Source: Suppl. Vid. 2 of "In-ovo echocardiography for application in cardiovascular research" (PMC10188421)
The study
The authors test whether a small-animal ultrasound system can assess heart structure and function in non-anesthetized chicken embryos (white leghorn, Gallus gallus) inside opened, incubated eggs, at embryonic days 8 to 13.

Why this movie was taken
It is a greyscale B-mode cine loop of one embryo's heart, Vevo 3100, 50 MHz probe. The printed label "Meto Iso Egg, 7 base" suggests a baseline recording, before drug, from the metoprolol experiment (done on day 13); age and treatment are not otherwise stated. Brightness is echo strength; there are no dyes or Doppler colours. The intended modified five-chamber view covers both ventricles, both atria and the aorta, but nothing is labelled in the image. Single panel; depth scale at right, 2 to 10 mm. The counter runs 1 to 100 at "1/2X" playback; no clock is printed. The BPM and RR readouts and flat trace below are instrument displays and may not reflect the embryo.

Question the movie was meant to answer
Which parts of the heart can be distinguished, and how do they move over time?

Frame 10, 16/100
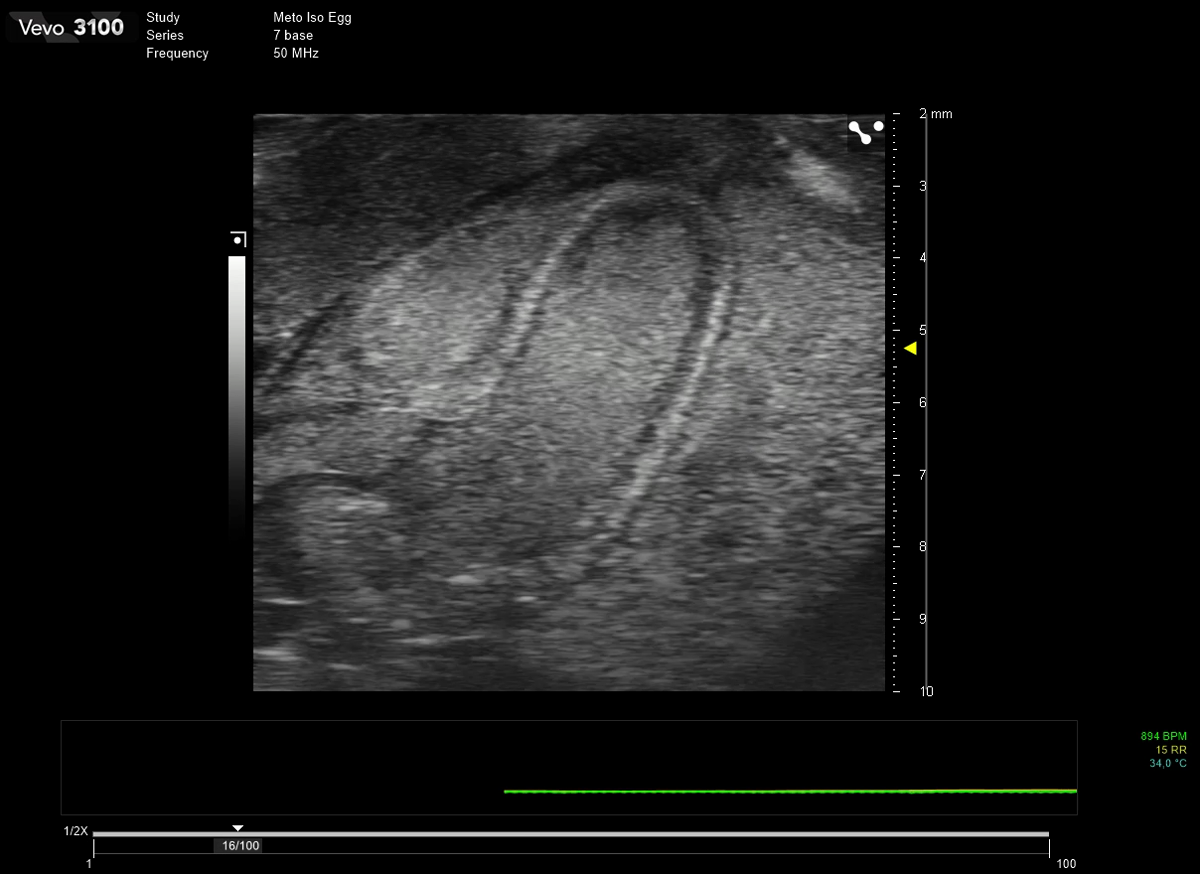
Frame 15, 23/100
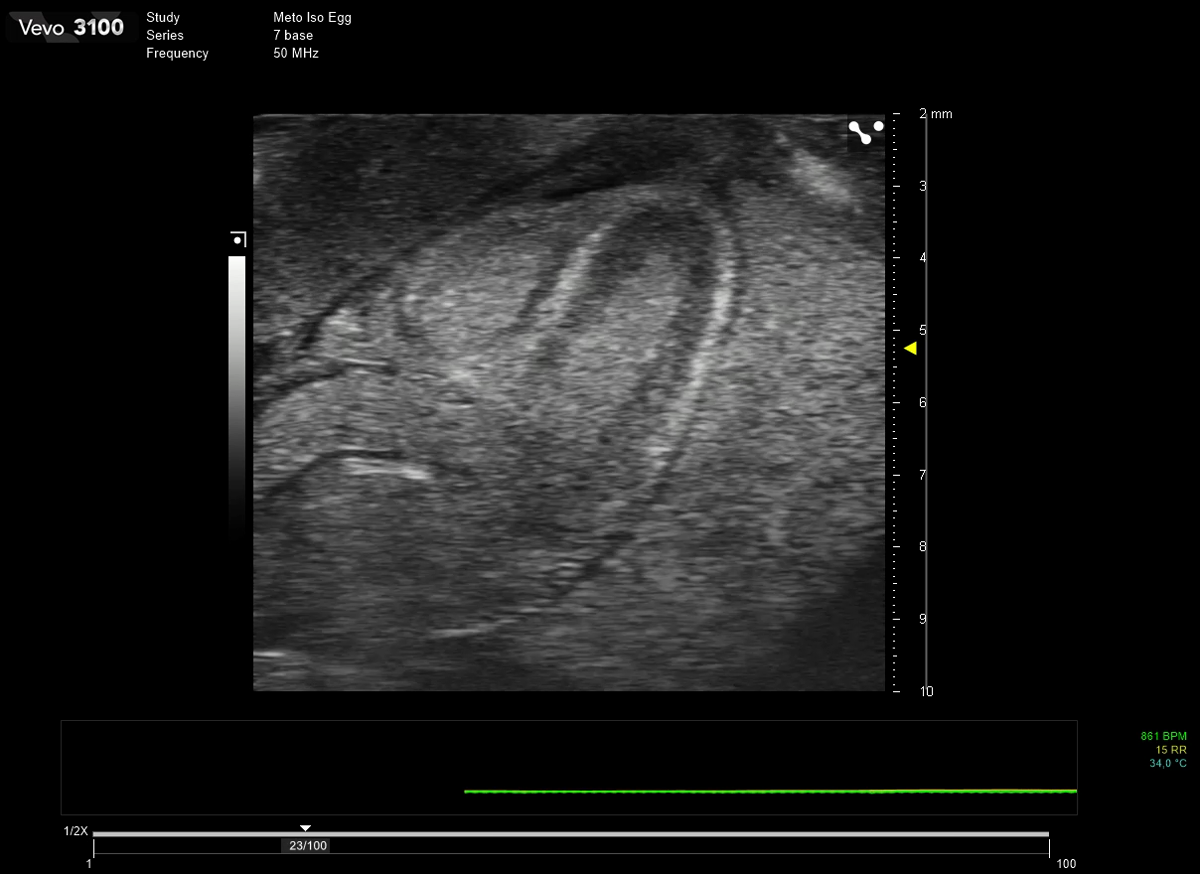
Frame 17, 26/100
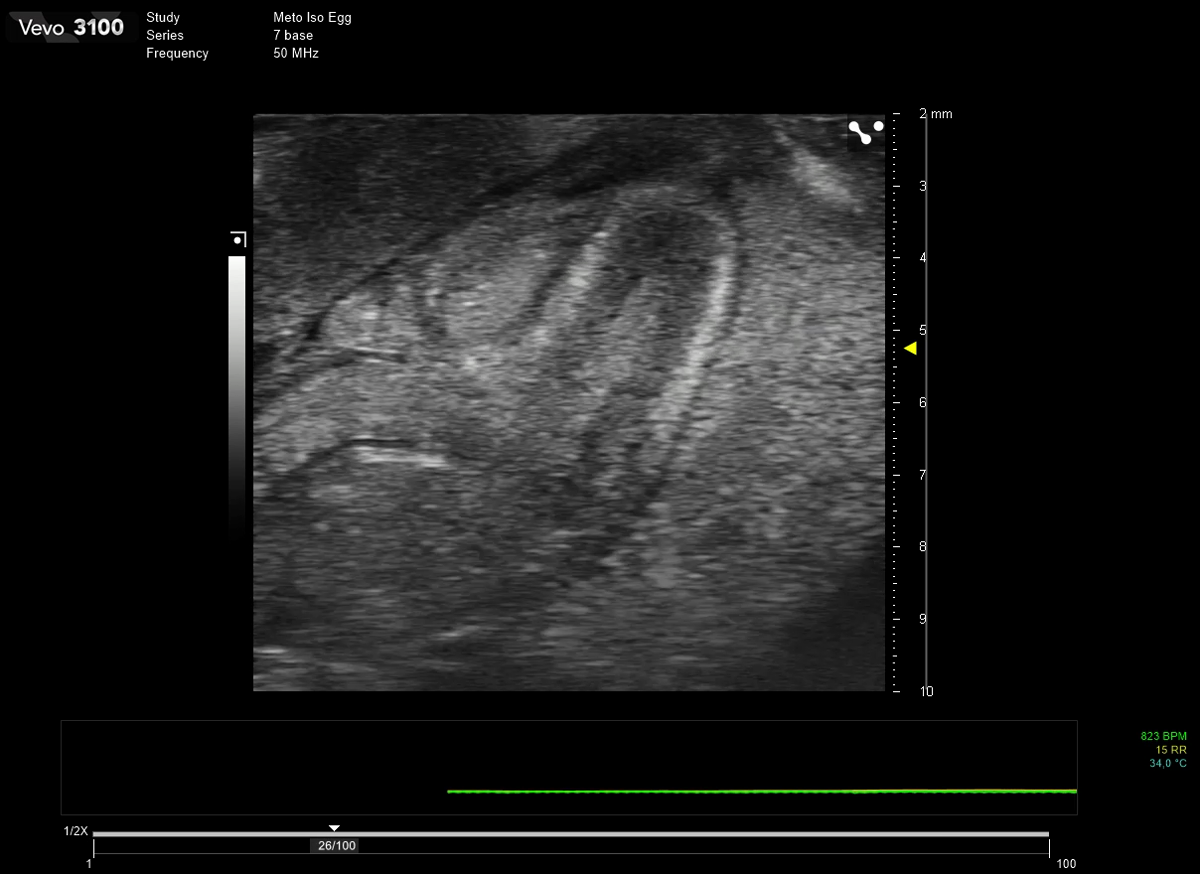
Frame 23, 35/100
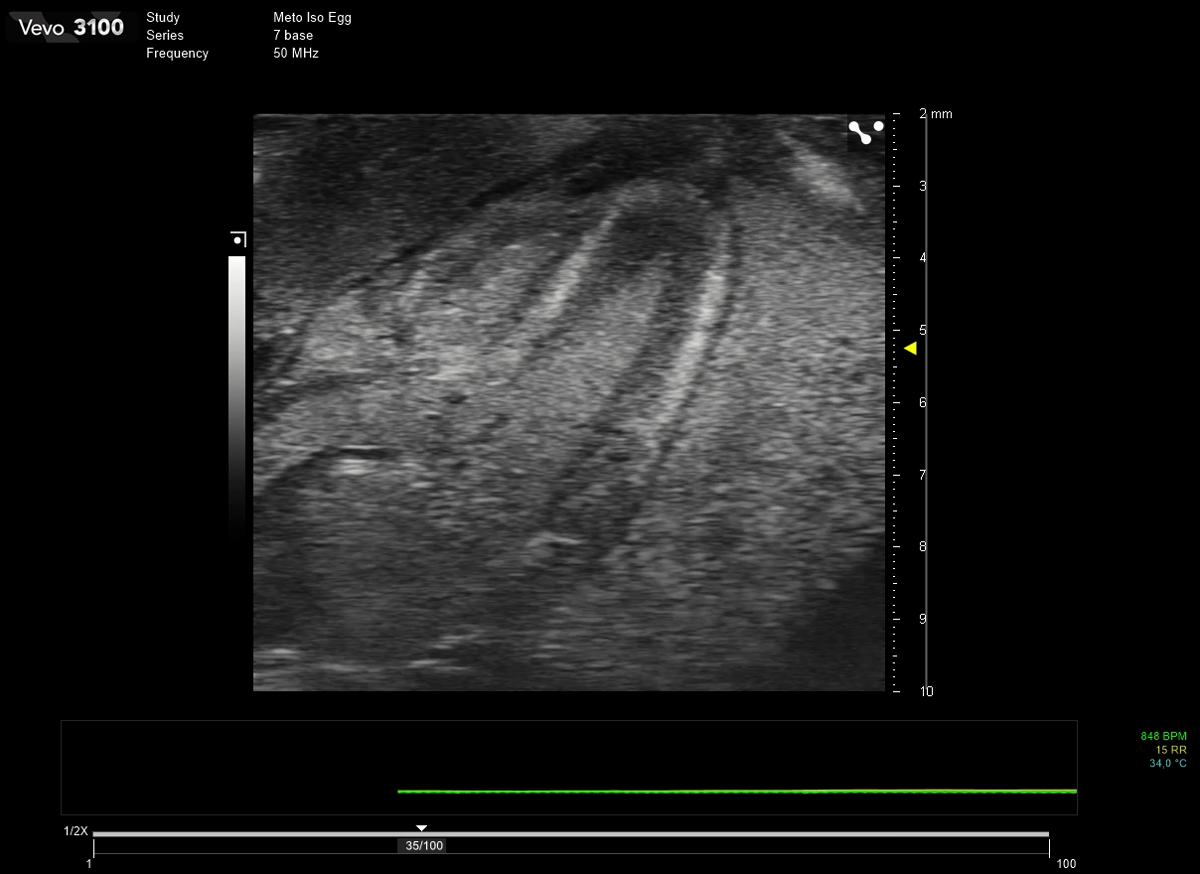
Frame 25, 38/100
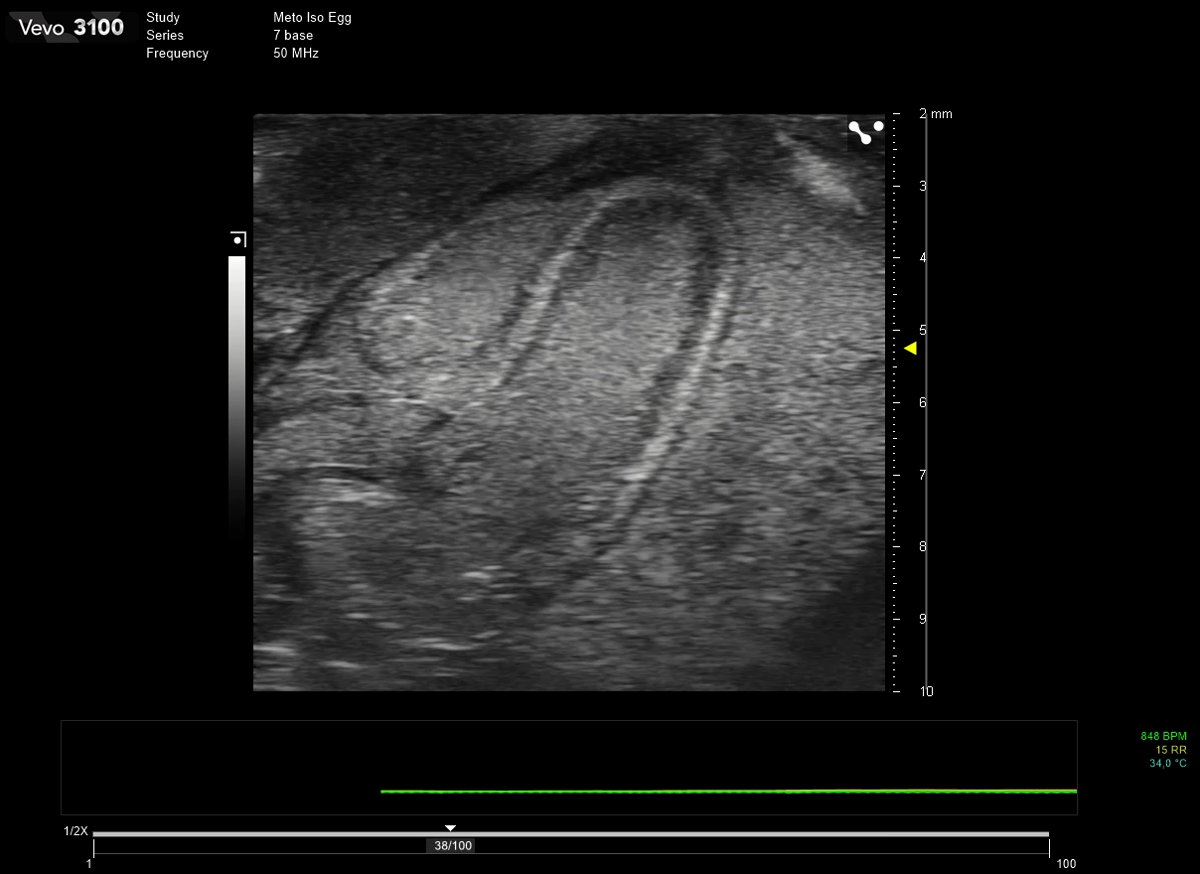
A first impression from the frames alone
The bright free-wall layer shortens more than the ventricle does and ends abruptly in systole. Seen: when the ventricle is full (frames 10, 12, 25, 27) the layer runs far toward the base, to roughly 8 mm depth. At end-systole (frames 18, 20, 35, 52) it ends bluntly near 6.5 mm, and dark wall continues beyond that end. By eye the end retreats more than twice as far as the basal wall moves (about 0.6 mm in the notes). Inference: longitudinal shortening alone does not explain this. Contraction could tilt basal fibres away from the angle that scatters best, twist could carry the bright sector out of the plane, or the base could shorten much more than the rest. Fibre-angle-dependent scattering is known in other hearts. The notes reported shortening but not this mismatch.

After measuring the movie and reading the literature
Bright heart-wall band's end mostly moves with muscle
In an ultrasound movie of one chick embryo's heart, a bright band in the left ventricle wall shortens and ends bluntly in each of four beats, and tracking shows that at least about half of that retreat, possibly all of it, is muscle really moving, while a faint tail near the base also fades.

The left ventricular free wall in this chick embryo carries a bright band between two dark lines. When the ventricle is full the band is long and thin; when it contracts the band is shorter, brighter and ends bluntly, with dark wall beyond. I found the blunt end in 4 of 4 beats of this one embryo. The first reader thought the end retreats more than twice as far as the base, so that shortening could not explain it.

First, what is weak. Forward and backward tracking disagree, tracking near the base is poor, and no tracking was run in the other movies. The cause of any fading is untested, because there is only one plane and one probe angle.

On a straightened wall, the steepest brightness step moves 65, 63, 55 and 34 px (mean 0.75 mm). The base moves about 51 px, so the twofold mismatch holds in 0 of 4 beats for this main step. The run to 8 mm in diastole is a faint tail whose end depends on threshold.

Does the wall at the end travel with it? Forward tracking from the diastolic step gives 50-64 px, matching the step in 3 of 4 beats, but one of four synthetic fading sequences also fooled this test (-30 px). Backward tracking from the systolic end is cleaner: fading gives at most 2 px, stretch 55-60, stretch with a fading tail 41-61, and the real movie 34-46. That rules out pure fading in 4 of 4 beats, yet accounts for only 54-71% of the step in beats 1-3. So about half to all of the retreat is real wall motion, and a fading share remains possible.

The band shortens about 20%, and the whole wall roughly 10-11%, the latter partly by eye. A milder mismatch may therefore be real. The faint tail loses about 37 grey levels. About 10 match darkening of tissue below the same columns, which I read as attenuation by contracted muscle; the neighbouring columns and near field do not change. The rest could be fibre tilt, twist or out-of-plane motion.

By eye, one other movie of three shows a blunt end, and only early in contraction; the metoprolol and d8 movies do not.

Figures 1-4 and 8 and the passages I read do not mention the band. Angle-dependent muscle brightness is established, fibre range changed little in beating sheep hearts, and chick ventricular strain has been tracked at a younger stage. I judge this mainly ordinary wall motion with some fading and shadow.

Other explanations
1. Material fading in place at the main end (e.g. basal fibre tilt), the reader's main idea. As the sole cause: rejected in 4 of 4 beats by backward tracking (34-46 px against -1 to +2 expected). As a part: open; it could supply up to about 30-45% of the retreat in beats 1-3. Angle-dependent echo is established (PMC10643982). Against: sheep transmural fibre range did not change significantly in systole (PMC5429761). No angle was measured here.

2. Twist or through-plane motion: untestable in one plane; could contribute to the tail's loss and to the forward/backward mismatch.

3. Shadow from contracted muscle: darkening is seen with an edge near column 655-680, close to the blunt end. Adding 11 levels back moves the thresholded ES end by only about 10 px at thresholds of 15-25, and 28 px at threshold 30. A partial cause. Against certainty: deep speckle matches only weakly between ED and ES (0.17-0.20, against 0.28-0.37 between beats at the same phase), so that tissue may also move.

4. Basal segment shortens much more than the rest: not supported; forward tracks at 290 and 380 keep their distance (90 to about 96 px), but tracking there is weak.

5. Gain or probe drift: rejected; near field 26.7 vs 26.5, outside tissue 117 vs 118.

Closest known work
Nearest, PMC10643982 (opened): heart-muscle echo is brightest with fibres perpendicular to the beam and weakest when parallel. Same: a known cause for bright bands. Differs: excised rat hearts, not followed through a beat.

PMC5429761 (opened): ultrasound fibre mapping through the beat in sheep; range about 96 degrees with no significant systolic change. Differs: adult sheep, no band or band end.

PMC10122626 (opened): ultrasound motion tracking and strain in ED 4.5 chick ventricles. Differs: earlier stage, no band.

PMC3305175 (search abstract only): human subepicardial fibres become more oblique in systole, which favours a tilt contribution.

Left as new: only the description of the band's end in one late chick embryo, and that at least about half of its retreat is wall motion.

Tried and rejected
- Per-frame automatic paths jumped between dark lines; replaced by a fixed systolic epicardial curve.
- Threshold end of the band unstable in diastole; replaced by steepest step.
- Unregularised block matching was scattered; regularised in a check.
- My earlier statement that the tracked point travels the full distance rested on forward tracking; backward tracking in a check narrows it to about half to all.
- Basal bright echo as annulus landmark: jumps about 60 px in one frame and hits the window edge; not used.
- Tracking in movies 5 and 6, other probe angles and short axis: not done or not available.
- Searches for bright wall bands in chick embryos found no match.

